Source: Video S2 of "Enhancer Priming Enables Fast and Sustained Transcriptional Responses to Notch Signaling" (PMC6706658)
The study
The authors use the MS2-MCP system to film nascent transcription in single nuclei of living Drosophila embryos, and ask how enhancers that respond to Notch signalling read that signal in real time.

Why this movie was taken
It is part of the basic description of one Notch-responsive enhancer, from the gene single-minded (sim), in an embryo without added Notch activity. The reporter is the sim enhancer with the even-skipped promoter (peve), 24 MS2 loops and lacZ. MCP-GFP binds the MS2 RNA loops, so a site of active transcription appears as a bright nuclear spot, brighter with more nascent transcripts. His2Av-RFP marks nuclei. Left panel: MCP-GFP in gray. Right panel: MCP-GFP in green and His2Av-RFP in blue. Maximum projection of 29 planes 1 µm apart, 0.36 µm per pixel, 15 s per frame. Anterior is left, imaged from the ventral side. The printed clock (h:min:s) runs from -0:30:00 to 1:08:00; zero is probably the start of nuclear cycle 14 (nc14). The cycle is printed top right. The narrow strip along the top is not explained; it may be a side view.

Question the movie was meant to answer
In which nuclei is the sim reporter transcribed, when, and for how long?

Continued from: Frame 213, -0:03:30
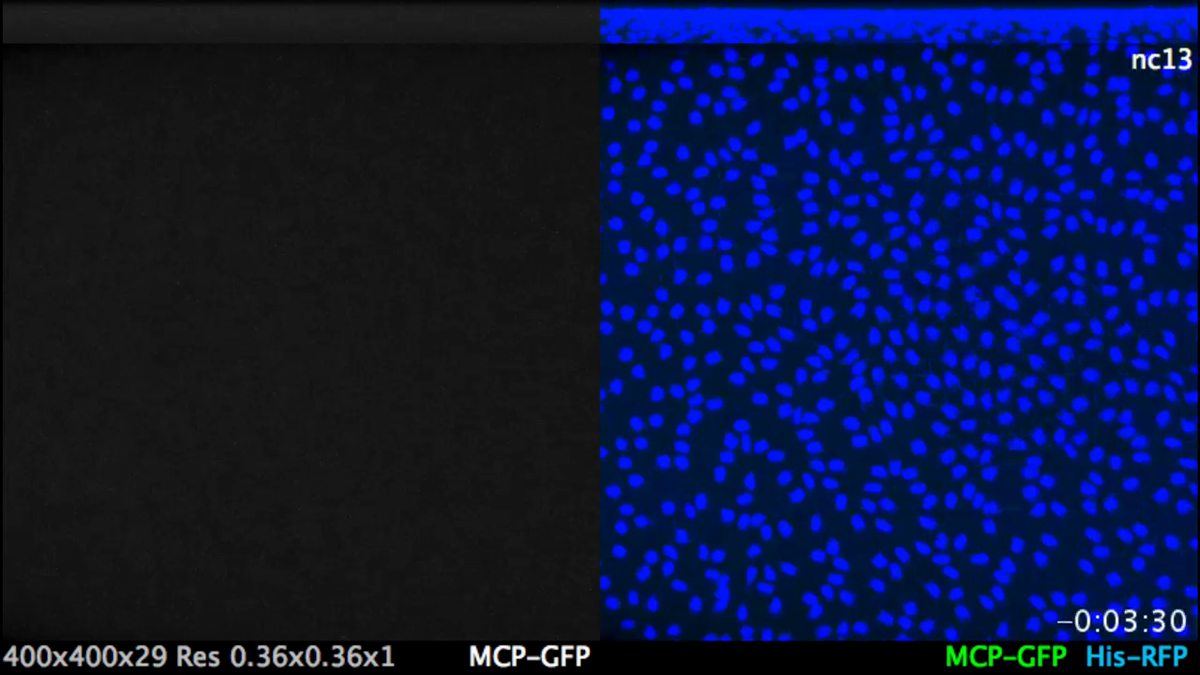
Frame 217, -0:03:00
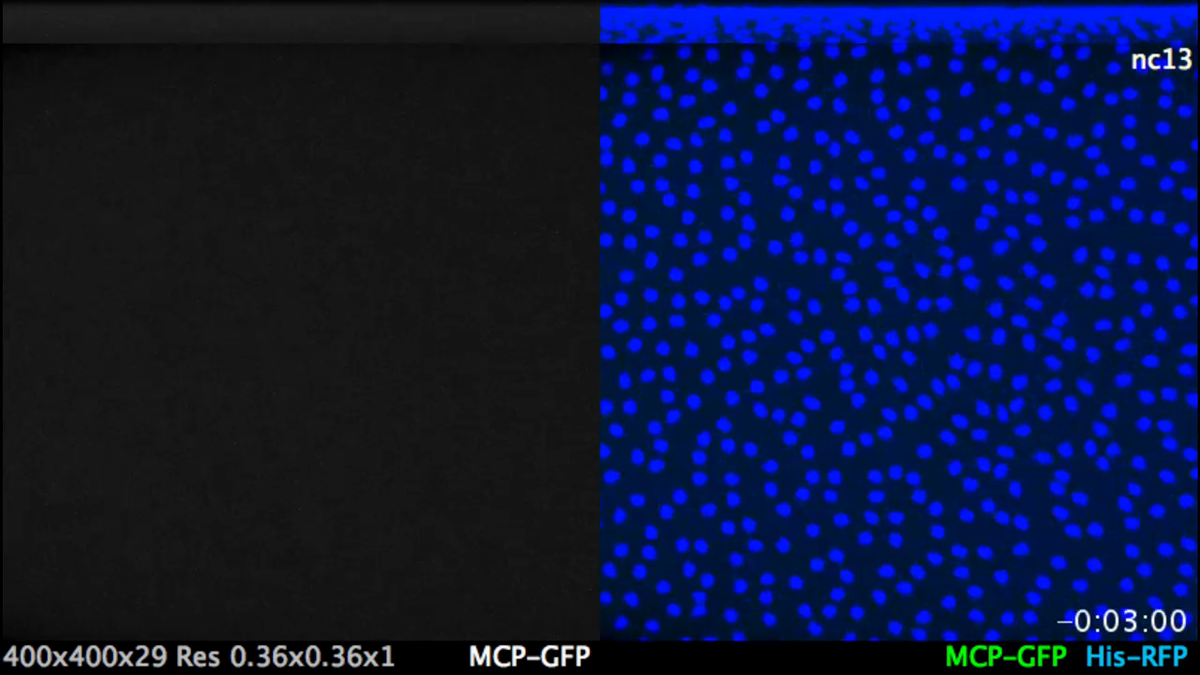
The embryo is taking its last-divided nuclei through telophase while the cortex redistributes the new nc14 nuclei. Around the late-dividing patch and toward the posterior, elongated, paired daughter masses become mostly separate and rounder within 30 s, and crowding gives way to wider spacing. His2Av-RFP stays bright and compact, so most nuclear swelling is still to come.

Nuclei on either side of the patch shift outward by roughly 2-3 µm. This supports the last note's idea that each region spreads after its own anaphase. Elongating central spindles and their astral microtubules probably push neighbours apart, although cortical flow could also contribute. Anteriorly, where division came earlier, spacing already looks more regular, perhaps as the cytoskeleton starts restoring order.

MCP-GFP still forms no spots. Chromatin this compact gives no information about Notch input.

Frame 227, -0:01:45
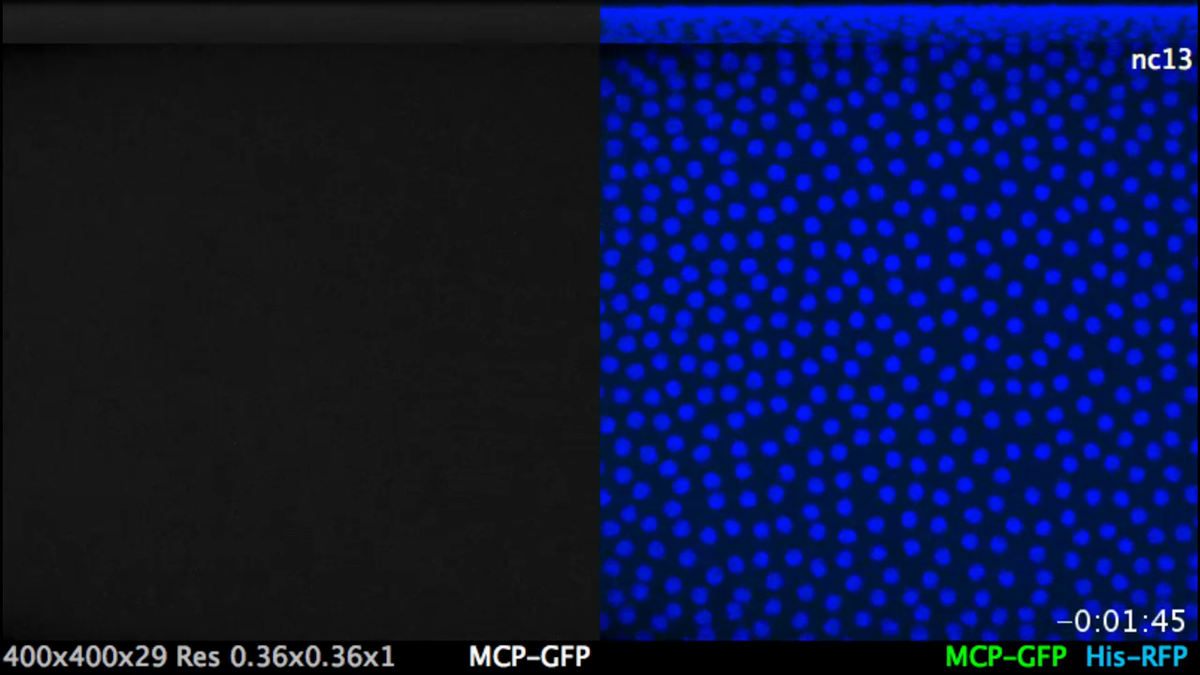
The embryo takes its nc14 nuclei out of telophase and restores order to the array. Irregular, often elongated chromatin masses round up by about -0:02:30, then widen by roughly a tenth and begin to dim in His2Av-RFP by -0:01:45. Anterior, central and posterior nuclei swell almost in step, so the head start of under a minute at anaphase leaves little trace in nuclear size.

Spacing evens out by -0:02:30, and packing then tightens quickly with no new division. Anterior nuclei move about 5-6 µm posteriorly, and posterior ones begin moving a few micrometres anteriorly slightly later. As after the nc12 division, the cortex probably recoils or cytoplasm flows back, while astral microtubules and actin keep neighbours apart. The earlier start anteriorly suggests that recoil follows division order.

MCP-GFP forms no spots. Nuclei have only begun to swell, so Notch responsiveness in nc14 is still untested.

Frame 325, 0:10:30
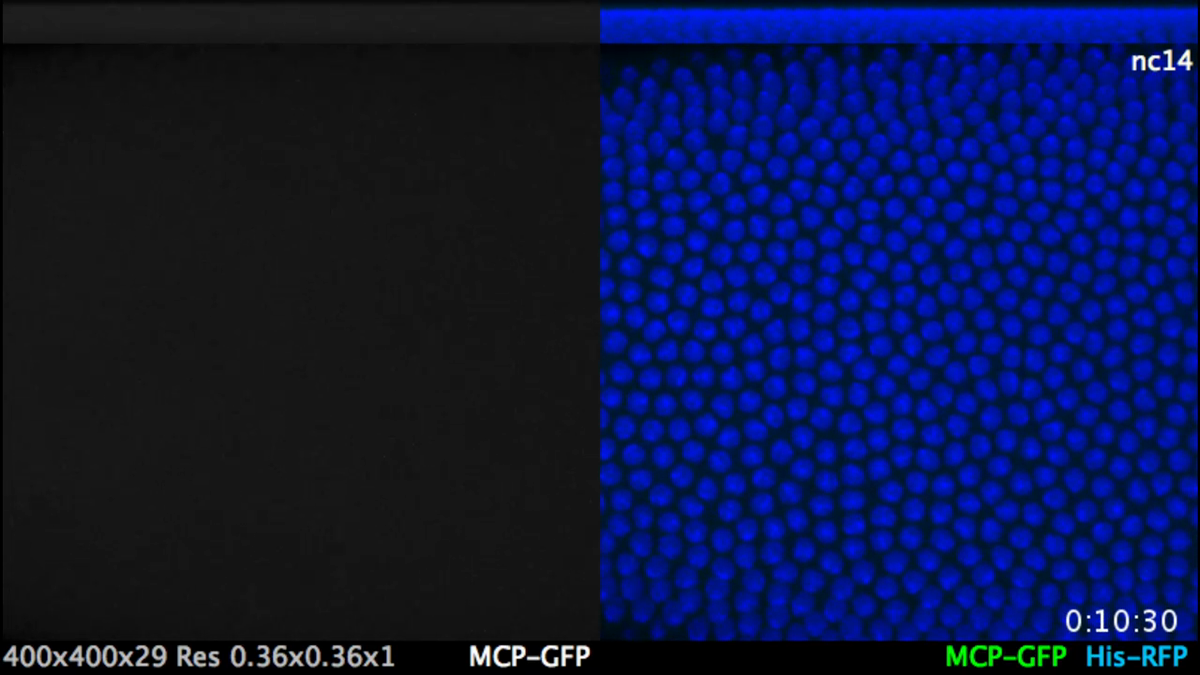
The embryo enters its long nc14 interphase and settles into an orderly nuclear array, but the sim reporter stays off. Nuclei widen by roughly a sixth, to about 4.7 µm, and dim in His2Av-RFP by 0:00:15, as envelopes re-form and chromatin decondenses. Packing tightens without division as both ends of the array draw in by about 5 µm, completing the cortical recoil described earlier, and crowded patches become more even by about 0:04:30, probably through actin and microtubules spacing neighbours. Change is then slow. By 0:08:30-0:10:30, nuclei stand out more sharply and many contain brighter His2Av-RFP patches, perhaps heterochromatin gathering into chromocenters, known to become prominent in nc14. No condensation begins, consistent with the cell-cycle pause.

MCP-GFP forms no convincing persistent spots or mesectoderm row. Even the scattered firing that followed within four minutes of anaphase in nc12 and nc13 does not return, so nc14 starts more silent than the cycles before it. Time to build nascent RNA is therefore not the limit. Effective Notch input is probably still missing, as cellularization is normally only beginning at this age, and Snail may now repress sim in the mesoderm; neither membranes, Snail nor Notch activity is visible here.

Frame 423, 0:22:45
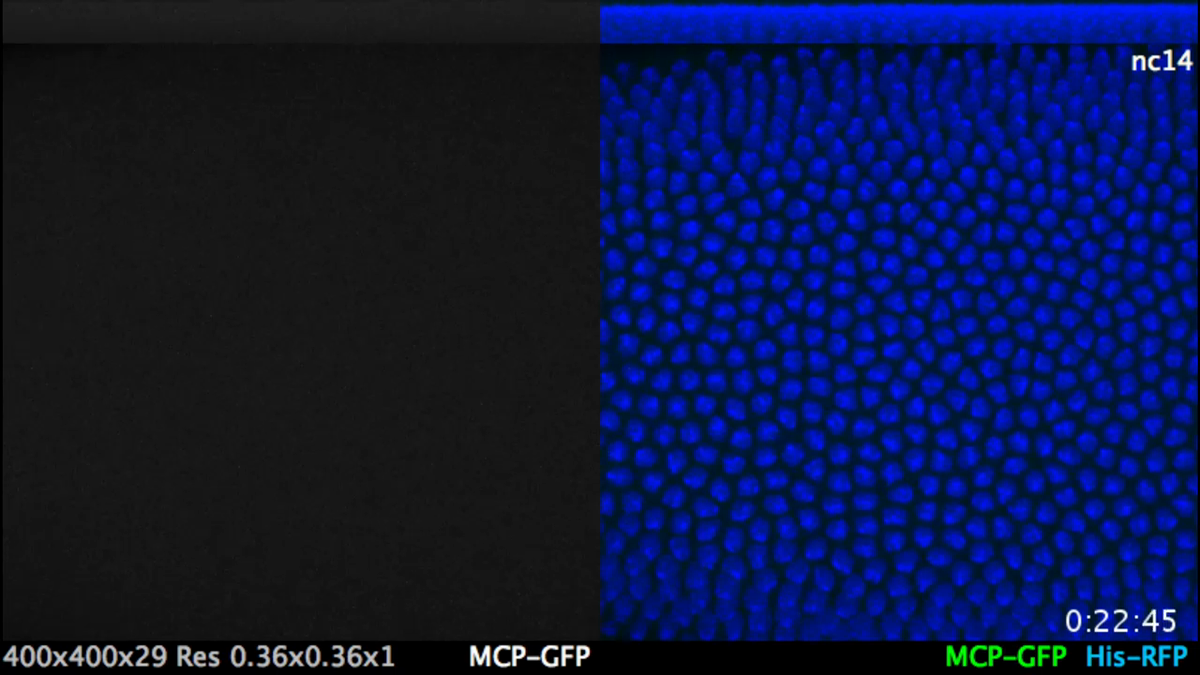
The embryo is reshaping its nc14 nuclei, probably as cellularization proceeds, while the sim reporter stays off. On the curved flanks, where nuclei are seen obliquely, they lengthen into tapered, overlapping streaks, most clearly by 0:22:45. Ventral nuclei, viewed nearly end-on, become narrower and more angular from about 0:14:30-0:16:30 onward. Together these views suggest apical-basal elongation rather than nuclear loss or mitosis; curvature alone would not explain the change over time. In other work, microtubules around each nucleus and the lamina protein Kugelkern drive elongation and surface irregularity, yet reducing Kugelkern does not delay Notch-dependent transcription [PMC8543148], so this nuclear shape change is probably not the switch being awaited. His2Av-RFP patches become sharper within nuclei, supporting the earlier suggestion of chromocenters, although the narrower shape may also concentrate signal.

Nuclei largely keep their neighbours, with no furrow forming. MCP-GFP forms no persistent spots or mesectoderm rows, so more than twenty minutes of nc14 has not sufficed for detectable activation. The enhancer is probably still awaiting effective Notch input: in other work, supplying active Notch early makes Notch-responsive enhancers fire before this age, and productive signalling starts only once lateral membranes have partly grown [PMC8543148].

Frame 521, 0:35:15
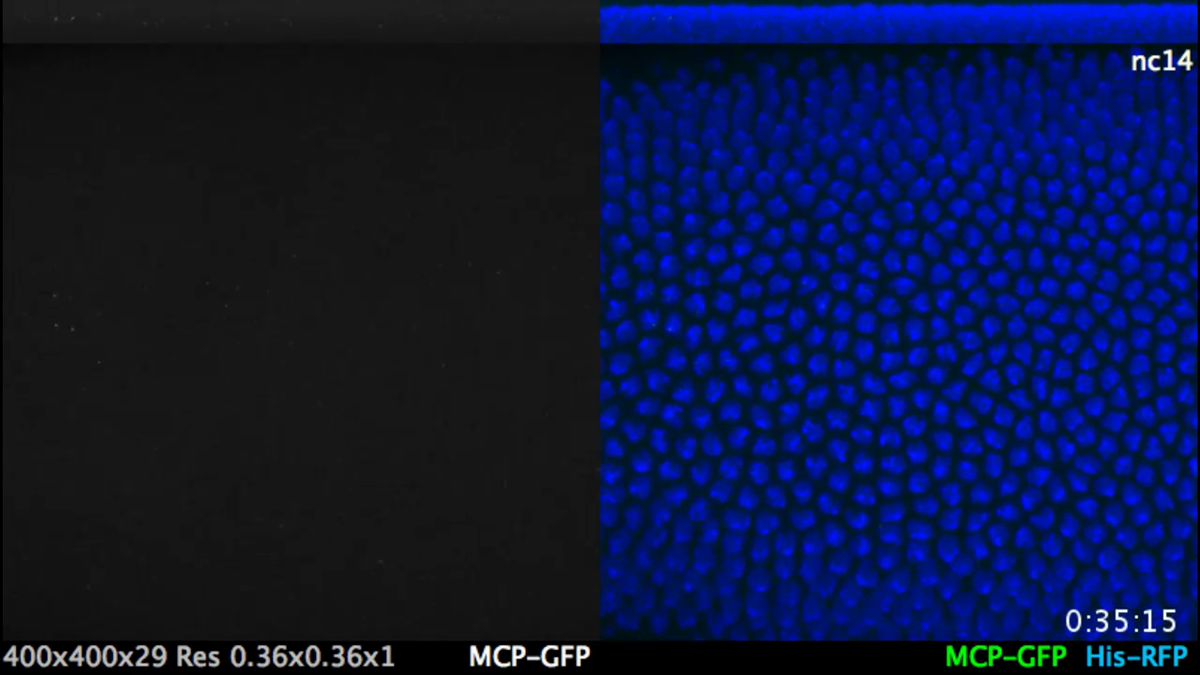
The embryo begins switching on the sim reporter, first in a few anterior nuclei. Isolated faint MCP-GFP puncta appear from about 0:25:00, scattered over the ventral region; most last only one to three minutes, and some lie over nuclei, so they may be rare transient transcription. Between about 0:32:00 and 0:32:45 a brighter anterior cluster forms. Several of its spots keep nearly the same positions two minutes later, lying on or beside nuclei, as nascent RNA at a gene would and random noise would not. By 0:35:15 fainter puncta join further posterior along the same line, and a few others lie scattered on one side of it, but they are too sparse to define mesectoderm rows.

Nuclei remain in interphase and keep a similar arrangement, so a new cell cycle does not explain this onset. More likely, effective Notch input is arriving as cellularization advances and Delta signalling changes in the mesoderm, perhaps slightly earlier anteriorly. The timing matches other work, in which Notch-dependent mesectoderm transcription starts about 30-35 minutes into nc14, while lateral membranes are still growing and Delta gathers into puncta in mesoderm cells [PMC8543148]. Whether the cluster marks a mesodermal border or leaky mesodermal transcription despite Snail cannot be settled here. No ventral furrow is visible, so onset precedes obvious mesoderm invagination.

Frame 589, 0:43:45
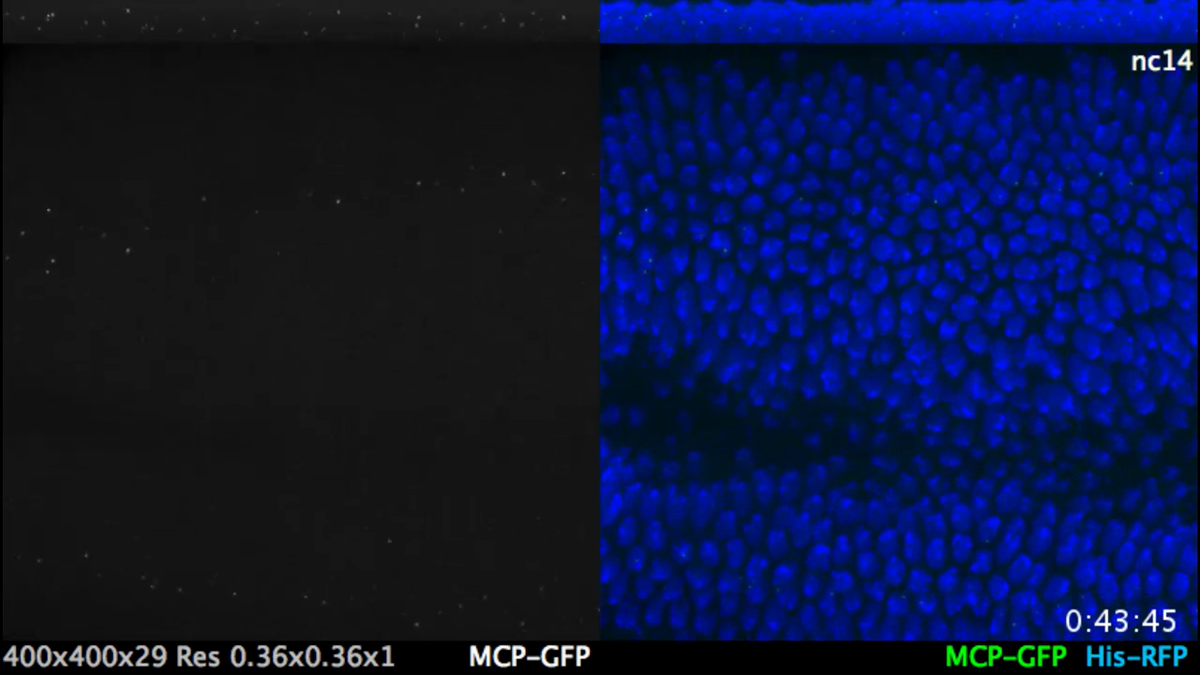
The embryo now resolves sim reporter activity into two mesectoderm-like rows flanking the mesoderm. MCP-GFP spots join along one border between about 0:36:45 and 0:39:30, before nuclei sink at 0:40:45, so onset does not require visible invagination. A sparser row on the other side comes into view from about 0:41 and is clear by 0:43:45. Its onset is unseen, because the whole surface rolls by roughly 15-20 µm between 0:39:30 and 0:43:45 and carries that border in from beyond the field, where its nuclei first lie deeper on the curved flank. The rows are about 80-100 µm apart. Nuclei between them almost all stay silent, as Snail repression predicts, while Delta from the mesoderm probably activates Notch next door. Spots in the first row start at different times over several minutes, anterior ones only slightly ahead, so nuclei do not respond simultaneously, and gaps remain.

The mesoderm begins forming the ventral furrow: nuclei dim as they sink, most strongly anteriorly, and neighbours lengthen toward the trough. From other work, apical actomyosin constriction drives this. The furrow lies between the rows and well away from the anterior cluster, which therefore probably marked a mesodermal border rather than the ventral midline.

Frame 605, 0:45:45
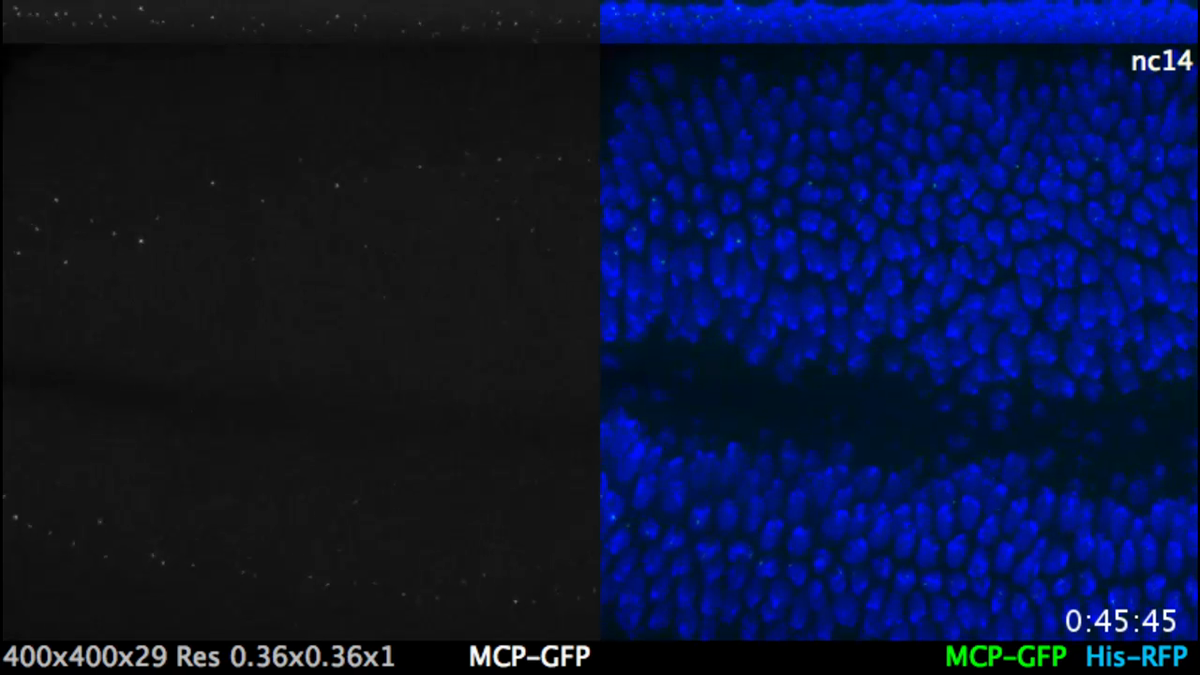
The mesoderm deepens and extends its ventral furrow while mesectoderm cells on both sides keep transcribing. At 0:43:45 the trough was emptiest anteriorly, with dim nuclei still in its posterior half; by 0:45:45 most of those have sunk too, leaving a nearly continuous gap. Nuclei at its margins lean and lengthen toward it, probably as constricting mesoderm cells pull on attached neighbours.

MCP-GFP rows survive this strain. They move closer by only about 4 µm anteriorly and 1 µm elsewhere, as expected if furrowing draws the flanks inward where the trough is deepest. Both rows also shift the same way by about 4-5 µm, so the embryo is still rolling. The anterior cluster lies about as far from the trough as the opposite row, supporting its assignment to the mesodermal border, although there it spans more than one nucleus in width.

A few spots persist between the rows, including one beyond the sparser row toward the furrow. These are probably rare escapes from Snail repression or a ragged border. Many row spots remain visible throughout the two minutes, suggesting sustained transcription.

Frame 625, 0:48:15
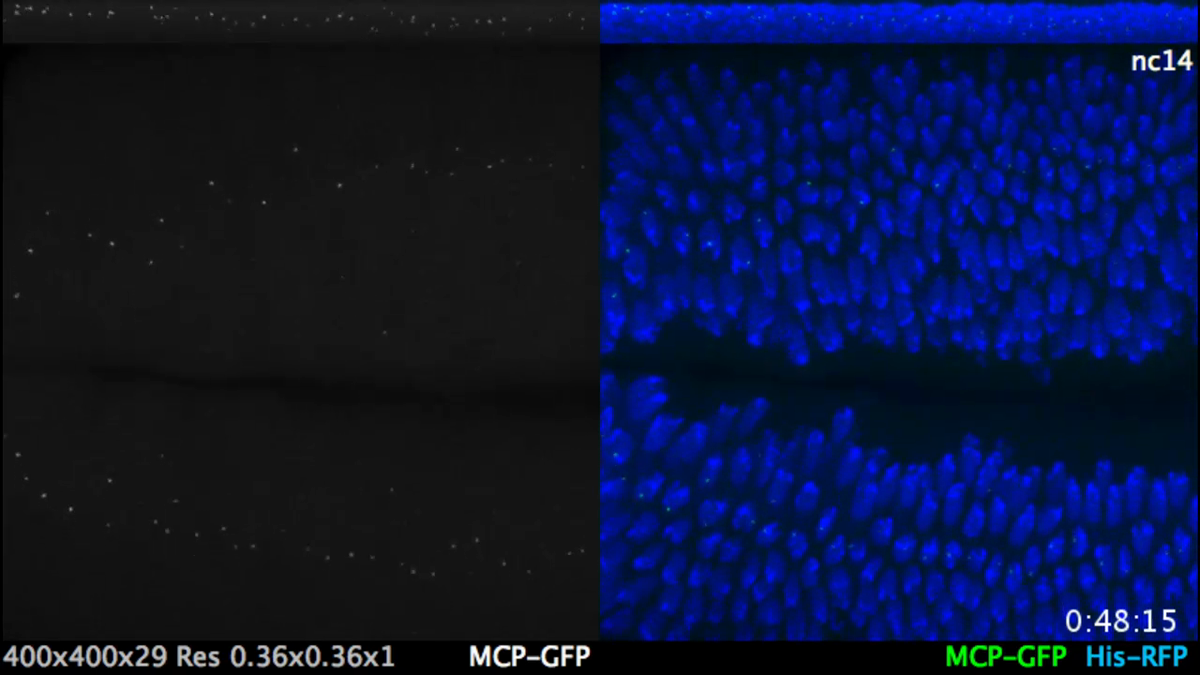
The embryo shifts from forming a shallow ventral trough to rapidly drawing mesoderm inside, which pulls the two mesectoderm rows toward each other. The last dim nuclei in the posterior trough disappear by about 0:47:00, and a dark cleft sharpens along the ventral midline. The rows close by roughly 8-10 µm along much of their length, and more anteriorly, faster than in the previous interval. This fits the known change from slow apical constriction to fast invagination, in which flanking ectoderm also moves ventrally. The initially sparser row moves further than the other and the cleft shifts too, so rolling or unequal pulling probably adds to convergence. Nuclei beside the trough stretch and tilt toward it, presumably following their cells.

That row now looks nearly continuous, probably because late-responding nuclei have switched on, although tissue rotation may also improve detection. MCP-GFP spots otherwise persist, so transcription continues despite large movements. Isolated spots between the rows remain rare, consistent with Snail still repressing sim in most mesoderm nuclei.

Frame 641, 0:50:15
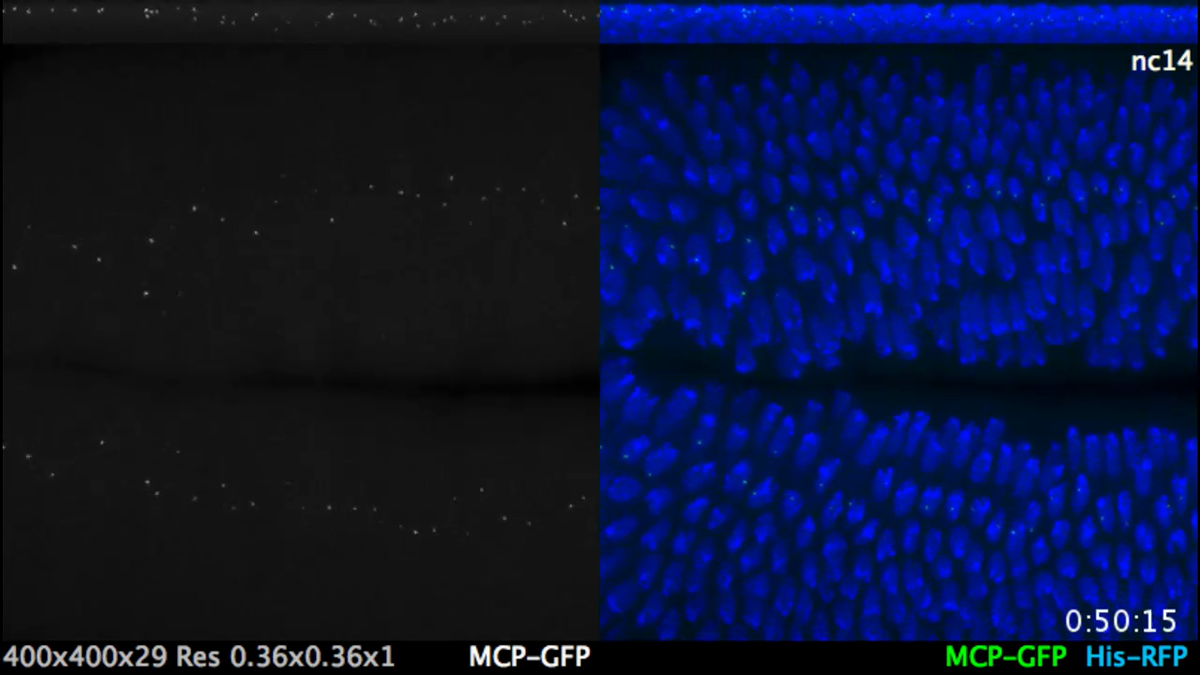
The mesoderm now pulls the flanks in at its fastest pace so far. The mesectoderm rows converge by roughly 13-17 µm in two minutes, fairly steadily, against 8-10 µm in the previous two and a half. The nucleus-free gap narrows clearly in the posterior, but the initially denser row advances several micrometres while the nuclear margin on its side barely moves. Nuclei between that row and the cleft are therefore probably rolling over the furrow lip and leaving the imaged depth, though tighter packing could contribute. On the other side, margin and row advance together more closely. The denser row also slides 1-2 µm anteriorly while the opposite row does not, so the flanks shear slightly rather than drifting together.

MCP-GFP persists in many row nuclei, so transcription still tolerates this displacement. Two isolated spots between the rows vanish, one by about 0:49:15 and one by 0:49:45, the latter at the lip. Internalization could hide them, but transcription ending would look the same, so their disappearance does not show renewed Snail repression.

